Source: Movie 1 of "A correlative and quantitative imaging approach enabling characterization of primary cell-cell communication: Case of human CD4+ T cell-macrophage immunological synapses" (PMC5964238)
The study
The authors develop live calcium imaging, cell tracking and correlated immunostaining to study contacts between primary human blood CD4+ T cells and monocyte-derived macrophages (MDMs) from the same donor. Bacterial superantigen (sAg), which crosslinks MHC class II to T cell receptors, can be added to MDMs beforehand.

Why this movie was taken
To record T cell calcium and movement over MDMs. Left, untreated MDMs (-sAg); right, MDMs pulsed with sAg (+sAg); both labelled Donor C. It is not certain whether SEE alone or a SEA/SEB/SEE mixture was used. MDMs are CFSE-labelled, shown grey-white. T cells carry Fura-2, shown as the 340:380 ratio on a 16-colour scale (higher ratio, more cytoplasmic calcium), and were perfused in as imaging began. Track lines are coloured by each T cell's maximum ratio: green up to 0.5, white 0.5 to 1.0, red 1.0 or more. Wide-field fluorescence, 10 s interval; clock in min:s, 00:00 to 19:40. Scale bar probably 50 µm (field about 470 µm wide). Fluid flow after perfusion can also move cells.

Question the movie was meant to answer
How do T cell calcium levels and movement compare on MDMs with and without sAg?

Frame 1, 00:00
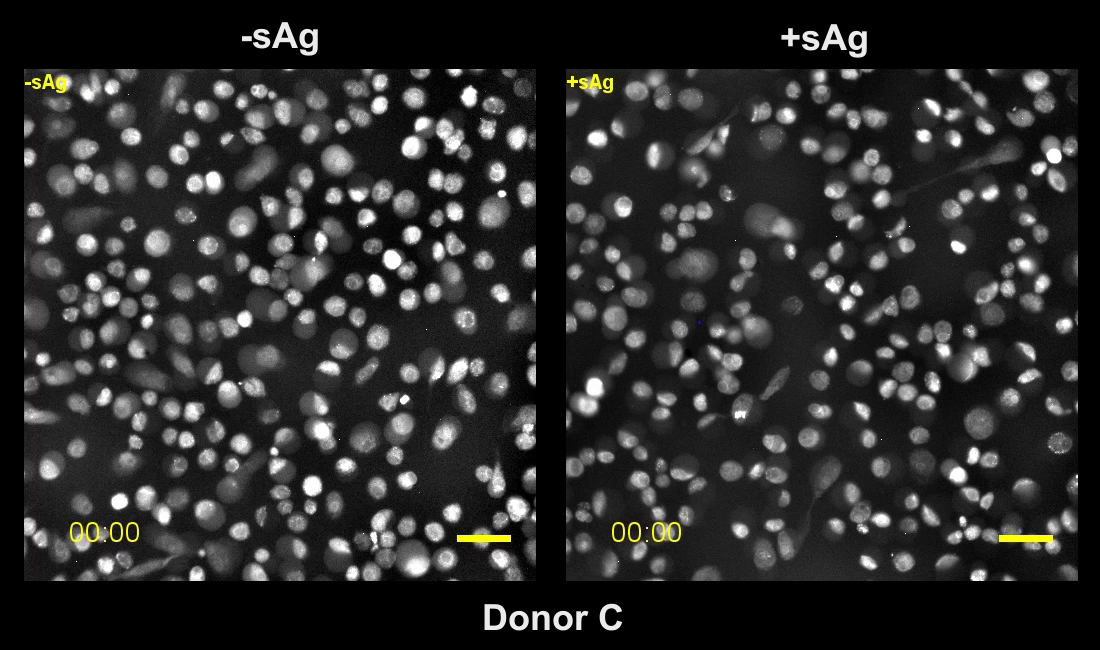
Macrophages grown from blood monocytes wait here as an antigen-presenting layer for CD4+ T cells from the same donor. Normally a T cell crawls over such cells, sampling peptides on MHC class II. When enough T cell receptors engage, PLCγ1 makes IP3, the ER releases calcium, and store-operated ORAI channels sustain the rise, which helps stop the T cell and drives NFAT into the nucleus. Superantigen bypasses peptide specificity by bridging MHC II to particular receptor Vβ families, so it should engage many T cells, though not all. The experiment asks whether T cells on pulsed macrophages raise calcium and slow down more than those on untreated ones, where self-peptide contacts should give mostly weak or brief signals.

At this moment the system is at its pre-contact baseline. CFSE marks macrophages in both fields, mostly rounded, with a few spindle-shaped or trailing a long thin process, as expected of a mixed adherent population. The untreated layer looks somewhat denser, so T cells there may meet macrophages more often whatever the antigen. No clear Fura-2-loaded T cell has landed and no tracks exist; one tiny low-ratio speck over the pulsed layer is too small to call a cell. Neither layer has yet been tested.

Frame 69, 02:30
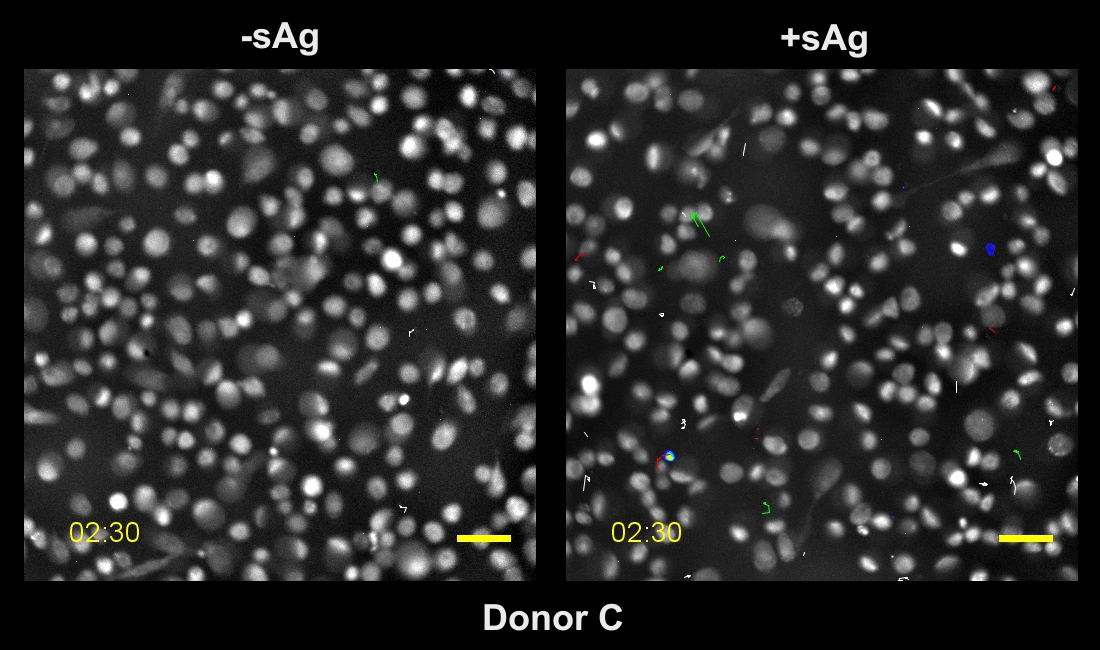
The first T cells are settling onto the macrophages, and one over the pulsed layer is already signalling. It comes into view near the lower edge at 01:50 as a broad, out-of-focus body at low-to-moderate ratio, as expected of a cell still descending, and glides about 15 µm, between one and two cell widths, while sharpening against the macrophage plane. By 02:30 its centre reads much higher. A rise within tens of seconds of touching down fits superantigen-bound MHC II engaging its receptors, with ER calcium release and then probably ORAI entry. Flow stress or a calcium transient independent of antigen could look the same in one cell. A second T cell, just landed on the pulsed side, is still at low ratio, as expected if it is at rest or lacks a matching Vβ.

Tracks begin by 00:10 on pulsed macrophages but stay few on untreated ones, which probably says more about uneven T cell delivery than antigen. Most tracks show no visible cell, probably because resting T cells fall below the lower limit of the ratio display; their colours give each track's maximum, so the few high-calcium tracks cannot time a response. Short straight segments may reflect flow or linking errors.

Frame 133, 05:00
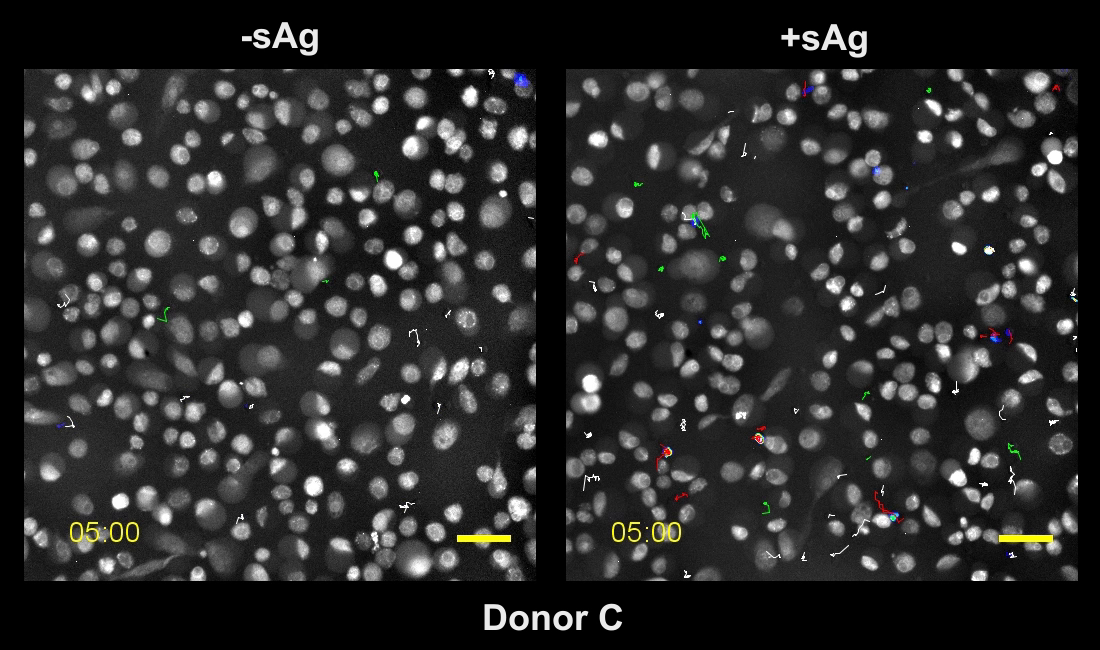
T cells on the pulsed macrophages now show several calcium patterns. The early responder near the lower edge reaches the top of the scale by 02:50 and remains high at 05:00, having shifted less than a cell width. Another, pressed against a macrophage, is already high by 03:50 and stays put. Minutes-long elevation outlasts a simple ER release, so ORAI entry is probably sustaining it, while calcium and adhesion hold the contact.

The T cell I suggested might lack a matching Vβ makes a small, brief rise around 03:00–03:20, returns to low, then climbs steeply from 04:10 to the top of the scale by 04:40, so it can respond; a weak first engagement may have preceded a stronger one. It lies in a gap with no labelled macrophage body touching it, so its contact, perhaps with a thin macrophage edge, is inferred. Two neighbours at the right peak around 04:20–04:40 and are low again by 05:00, suggesting weaker or interrupted engagement. Another T cell crawls about 28 µm past macrophages between 03:10 and 04:30 at low-to-moderate ratio, then slows beside one, still not strongly raised.

On untreated macrophages, one clear T cell has arrived, at low ratio, and no track reaches the highest class. That favours a superantigen effect, but too few T cells have landed there for a fair comparison.

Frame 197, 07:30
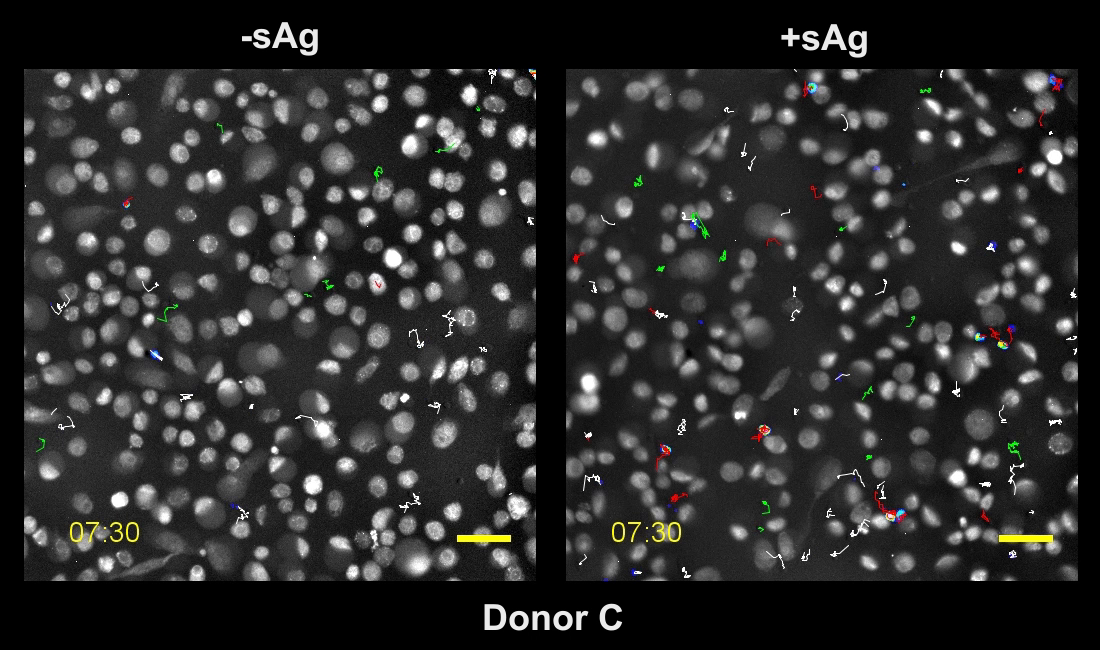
T cells on the pulsed macrophages are now mostly holding their contacts, but with different calcium rhythms. The one pressed against its macrophage since 03:50 stays high, with only partial dips, as continued ORAI entry would give. In contrast, one of the pair at the right, which I read as weakly engaged, is high again by 05:20 and again at 06:20–06:40, so repeated spikes fit better. Pulsatile receptor signalling or cycles of store release, ORAI entry and pump clearance could produce this. Low readings across this layer near 07:20 coincide with brief defocus and count for less. A T cell near the upper edge is low at 05:00, reaches the top of the scale by 05:40–05:50, and is still raised at 07:30 in nearly the same place.

The T cell that had crawled past macrophages below now holds still. Its ratio climbs only from 06:00, reaching the top by 06:50, with another T cell beside it from about 06:30. Stopping thus came before strong calcium in this cell, so adhesion or early receptor signals may have slowed it first.

Untreated macrophages no longer look silent. A T cell arriving at 05:30 at the upper left is high by 05:40, and one at the upper corner rises from 05:20 and is strongly raised from 06:10. Self-peptide contact, adhesion or flow stress may trigger these, and human T cells can also make antigen-independent ORAI1 transients [PMC5747518]. Superantigen therefore probably makes strong signalling more frequent rather than being strictly required.

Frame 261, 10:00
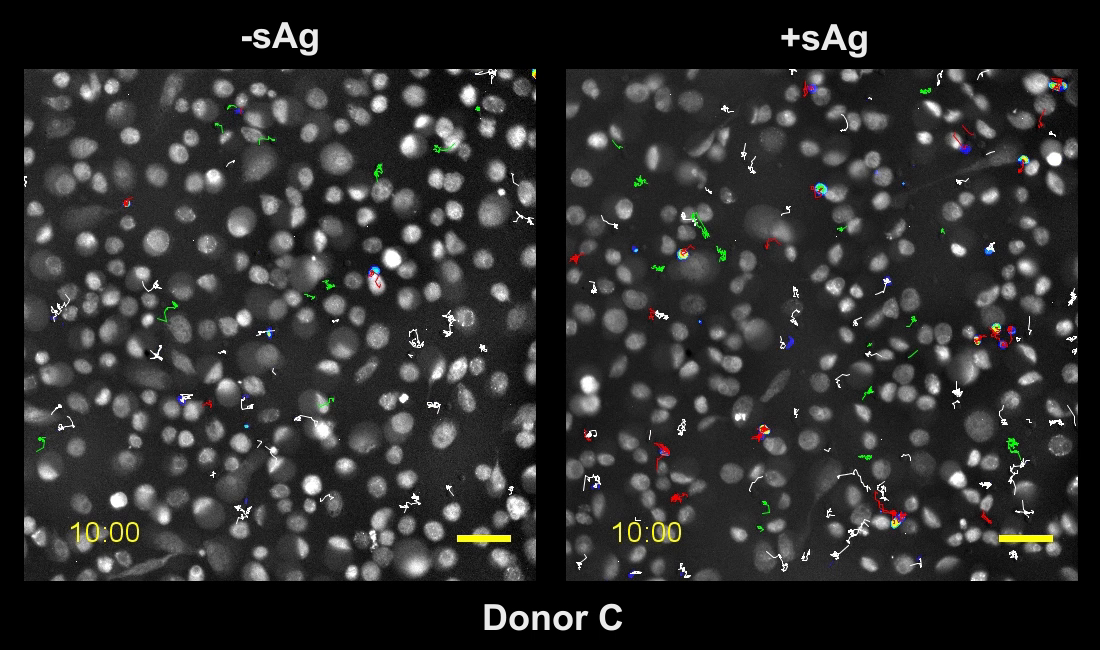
T cells on the pulsed macrophages keep being recruited into strong signalling, and some now show the shift from searching to holding. Beside a macrophage in the upper centre, a T cell is at low ratio at 07:50, high by 08:20, dips around 09:10 and partly recovers without leaving; its track shows that it had already been moving in this small area for over two minutes before its calcium rose. Beside a large macrophage left of centre, another tracked there for about a minute becomes visible at 09:50 and is high by 10:00. Next to a macrophage at the upper right, by the spindle-shaped one, a T cell is stretched out as its ratio climbs to high between 08:50 and 09:40, then is compact at 10:00, slightly past its peak. Calcium-dependent loss of polarity, with myosin and actin reorganised around the contact, could explain this.

In the cluster at the right, neighbouring T cells rise and fall out of step, so each probably cycles on its own rather than following flow or a shared medium change. The upper-edge responder fades to low by 10:00, while an elongated T cell at mid-field rises only modestly.

On untreated macrophages, the upper-corner T cell stays strongly raised until about 08:40 before fading, and the upper-left one keeps pulsing. A central T cell, visible at low ratio from 09:00, rises only to moderate and stays beside its bright macrophage, although its track is in the highest class; macrophage label may contaminate its ratio. Most others remain low.

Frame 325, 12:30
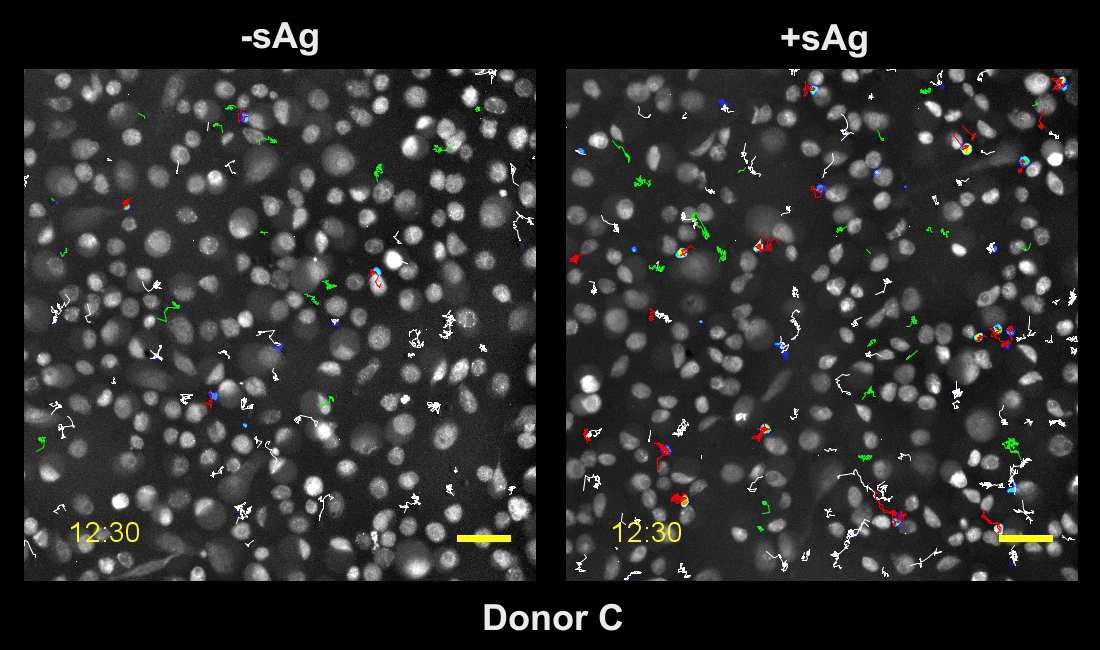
T cells on the pulsed macrophages are signalling repeatedly from contacts they keep, and a fresh group of strong responses starts. Near the upper right, a T cell at low ratio at 10:00 is high by 10:20, at the top of the scale by 10:40 and still high at 12:30, in nearly the same place. At the lower right another goes from low at 11:00 to the top by 11:20, dips at 12:00–12:10 and is high again by 12:30. In the lower left, one tracked there since about 03:20 with almost no visible signal is high by 11:00, so a T cell can linger for minutes before responding; it is stretched while high, so strong calcium need not round a cell up.

Right of the large macrophage left of centre, another is high around 11:20, low at 12:00 and high again at 12:30, while the upper-edge responder I saw fade has risen again. So a low reading need not mean release: the contact can outlast each pulse, probably as stores refill and receptors re-engage. The upper-centre cell fades to low by about 12:20 and the spindle-side cell to moderate, both without leaving.

On untreated macrophages, the central T cell falls to low by 10:20 and returns to moderate by 12:30, and two others, one lower-central from 11:30 and one near the top, are only low to moderate. Holding and pulsing therefore occur without superantigen too, perhaps through self-peptide or adhesion signals, though a focus shift there near 11:00 could alter the reading. Such cells remain fewer than on the pulsed side.

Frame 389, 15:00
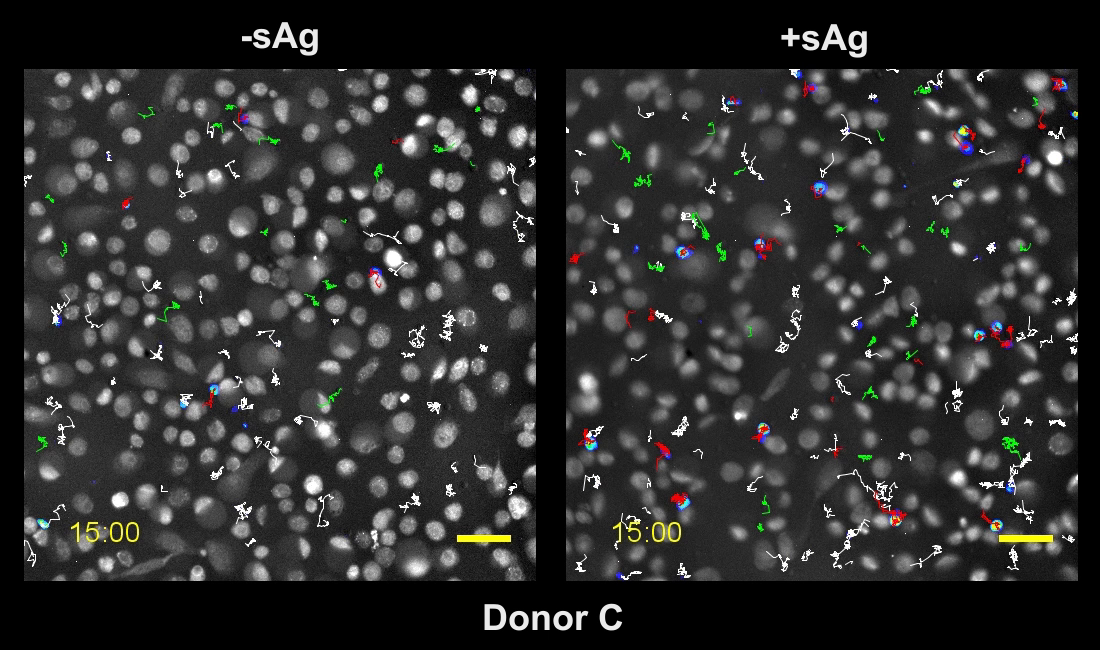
T cells on the pulsed macrophages are cycling within contacts they keep, and cells sharing one macrophage do so independently. At the upper right, a second T cell appears by 13:00 against the earlier responder and is high by 13:20. It stays mostly high through the interval while its neighbour has dropped back by 13:50, so each probably follows its own receptor signalling and store cycle. In other T cells, CRAC channel entry and IP3-driven release both oscillate and feed such pulses [PMC10641176]. The upper-centre T cell, low for about a minute and a half, climbs from 13:50 and is high at 14:20–14:30. At the far left a new T cell goes from low at 13:00 to high by 13:10 and holds near the top of the scale for over a minute, while the lower-right responder stays high throughout.

In contrast, the T cell beside the spindle-shaped macrophage fades to low from 13:50 without leaving. The weakly raised mid-field T cell moves little and is no longer visible by 14:30, its track also ending, so it may have detached. The pulsed layer is out of focus at 15:00, so its ratios there are less certain.

On untreated macrophages, the lower-central T cell rises sharply at 12:40 and stays raised, with partial dips, until 14:40, a response about two minutes long; a neighbour that has appeared beside it stays low. Prolonged strong signalling therefore does not strictly need superantigen, but it remains rarer here.

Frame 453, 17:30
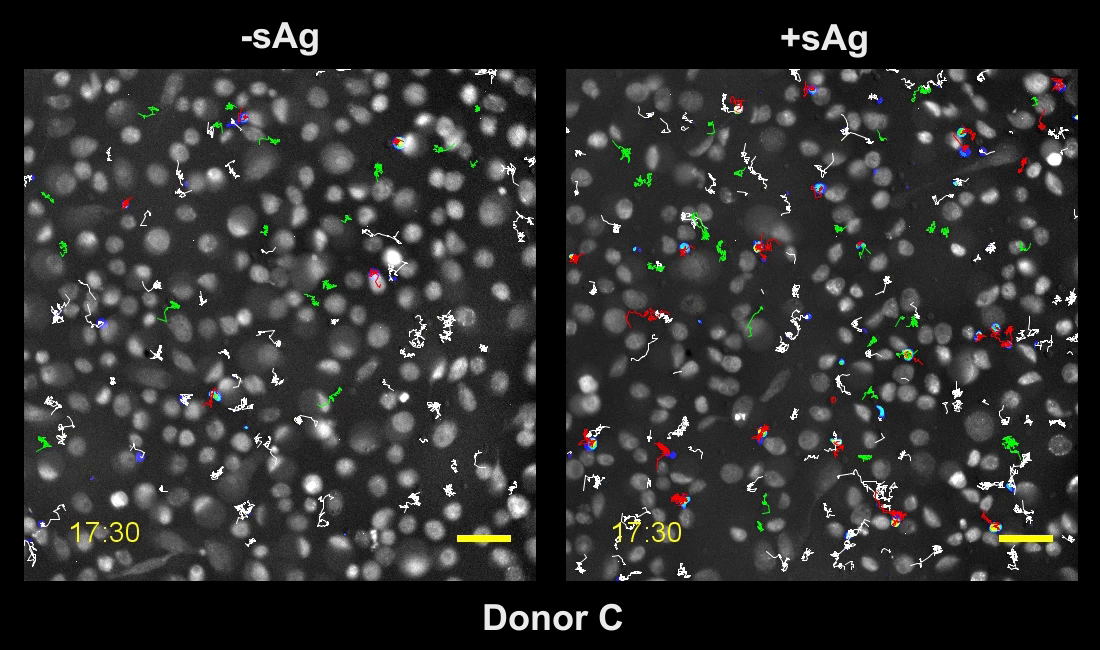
T cells on the pulsed macrophages are still entering contact and signalling, but a strong calcium rise does not commit each one to the same behaviour. Right of centre, a T cell is high by 15:50, peaks at 16:00–16:20 and remains raised and in place at 17:30, consistent with sustained ORAI entry at a stable contact. Just below it, another comes into view at 15:50 as a faint, broad body, as a settling cell would, and is high by 16:10. It stretches out from 16:30 while still raised, is low by 17:10–17:20, then rises again at 17:30 while still stretched, having hardly moved. Its shape and calcium are therefore only loosely linked: weakened receptor engagement may have let it regain polarity, or it may be spreading along a macrophage edge.

Established contacts differ too. The upper-centre T cell drops to low by 15:20 and recovers only slightly by 17:30, while the lower-right one stays high throughout. The T cell beside the spindle-shaped macrophage stays low, but a different one near that macrophage's thin process, raised since about 14:30, keeps fluctuating at moderate to high ratio.

On untreated macrophages, the lower-central T cell falls to low around 15:10, is raised again at 16:00–16:30, and pulses once more at 17:00. Another reaches high ratio beside a bright macrophage by 17:00–17:30, after over three minutes of tracked presence there without visible signal, so delayed responses occur on this side too. Such responses remain fewer there.

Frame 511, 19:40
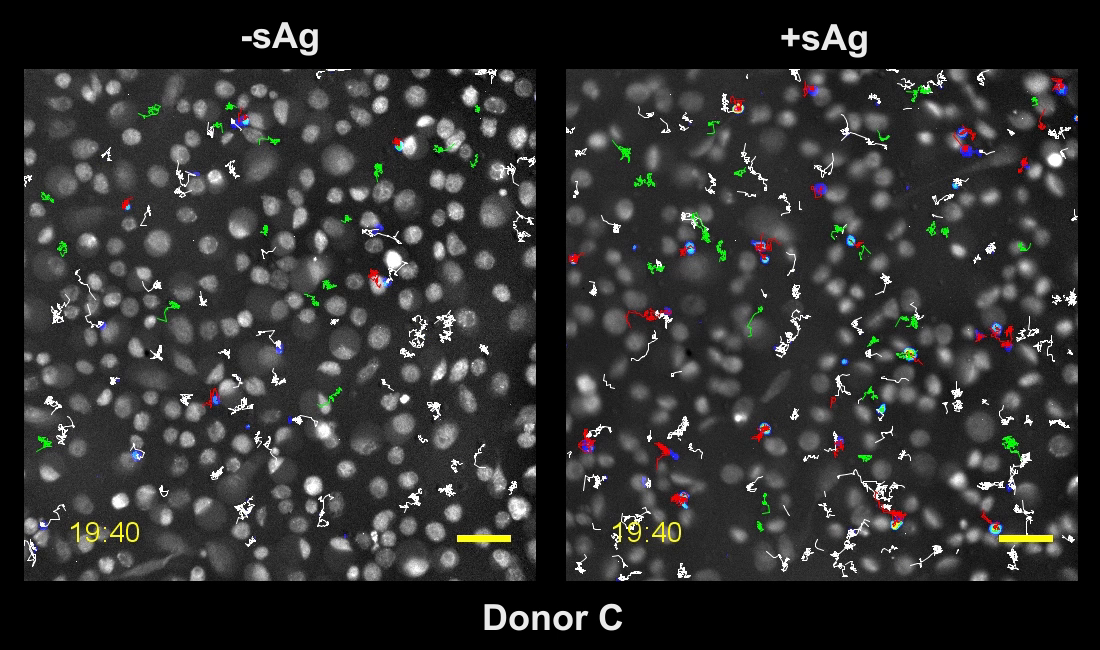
T cells on the pulsed macrophages end the recording still attached and signalling, some steadily and some between pulses. The lower-right T cell, the one pressed against its macrophage since early on, and the right-of-centre one remain raised, probably through continuing ORAI entry. Others cycle: the upper-centre T cell pulses again at 17:40–18:10 and is low by 19:40. The far-left T cell falls from high at 17:40 to low by 18:10, broadening as it does so, yet keeps its place, which fits calcium clearance without release of the contact. The one right of the large macrophage dips by 18:40 and partly recovers. The cell that had stretched out right of centre fades from view at 19:20 and is compact again at moderate ratio by 19:40. Defocus in this layer makes the final ratios less certain.

On untreated macrophages, the lower-central T cell pulses twice more, near 18:00 and 18:30, and then subsides; the one beside the bright macrophage stays moderately raised, and another lower down rises modestly by 18:00.

Overall, highest-class tracks are about fivefold more numerous with superantigen, roughly twenty-five against five, beyond the modest difference in total tracks. Movement does not separate: tracks typically span about 10 µm in every class on both sides, so adhesion alone may restrain T cells. One donor and uneven delivery limit the comparison.

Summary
CD4+ T cells sample MHC class II on macrophages. Receptor engagement releases ER calcium, ORAI entry normally sustains it, and calcium helps T cells stop; superantigen drives this by crosslinking MHC II to many receptors. At 00:00 no clear T cell had landed. One settling on pulsed macrophages from 01:50 was signalling by 02:30, reached the top of the scale by 02:50 and stayed high at 05:00 with little displacement. Another rose slightly at 03:00–03:20, then strongly at 04:10–04:40. A third crawled about 28 µm, stopped by about 04:30, and only then rose, peaking near 06:50. Later, some pulsed-side responders stayed high for many minutes, while others pulsed within held contacts, out of step with neighbours; the upper-centre T cell peaked near 08:20, 14:30 and 18:00. A group of new responders began at 10:00–11:20, and others as late as 15:50. On untreated macrophages most T cells stayed low, but a few signalled strongly from about 05:40, and the lower-central one was raised from 12:40 to 14:40 and again near 16:00, 17:00, 18:00 and 18:30. At 19:40 many pulsed-side responders remained in place, several between pulses.

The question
The movie answers partly: clearly in direction for calcium, weakly for movement. At 05:00 untreated macrophages had no highest-class track, whereas pulsed ones already had several. By 19:40 I count about five against twenty-five, a larger gap than that in total tracks (about 90 against 140). Companion recordings from two other donors show the same direction. Superantigen therefore makes strong signalling earlier and more frequent, but is not strictly required. Track spans are typically about 10 µm in every calcium class on both sides, so a superantigen-specific arrest is not shown here; in one companion donor, low-calcium tracks on pulsed macrophages do range further than highest-class ones, though flow may contribute. Uneven delivery, linking errors, defocus and track classes that do not always match the cell beneath them limit the comparison. Some responders touch no labelled macrophage body, so contact is partly inferred.

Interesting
First, T cells in held contacts pulse independently, even on one macrophage (right-hand cluster at 10:00; upper right, 13:20–15:00). Each may run its own cycle of receptor signalling, store release and refilling; in Jurkat T cells both IP3 receptors and CRAC channels oscillate, the latter contributing most [PMC10641176]. I am fairly sure of the asynchrony, unsure of the cause. Faster imaging with ORAI or Src-family kinase inhibitors, and an ER calcium sensor, would separate these.

Second, a few T cells on untreated macrophages signal strongly, some repeatedly without leaving. Self-peptide recognition, adhesion, or spontaneous ORAI1 activity, known in human T cells without antigen or cell contact [PMC5747518], could explain this. The pulses are clear, but in few cells. MHC II blockade, integrin blockade and a macrophage-free surface would test it.

Third, several T cells linger or stop before their calcium rises (one stops by 04:30 and peaks at 06:50; one in the lower left is tracked from 03:20 and high only at 11:00), so slowing may not always follow strong calcium. Shape tracks calcium only loosely: one cell goes from stretched to compact near its peak (08:50–10:00), as expected if round T cells signal more strongly [PMC4549951], but others are stretched while high (lower left, from 11:00; right of centre, 16:30). Imaging T cell and macrophage membranes with calcium, using chelation or ionomycin, would show which leads.

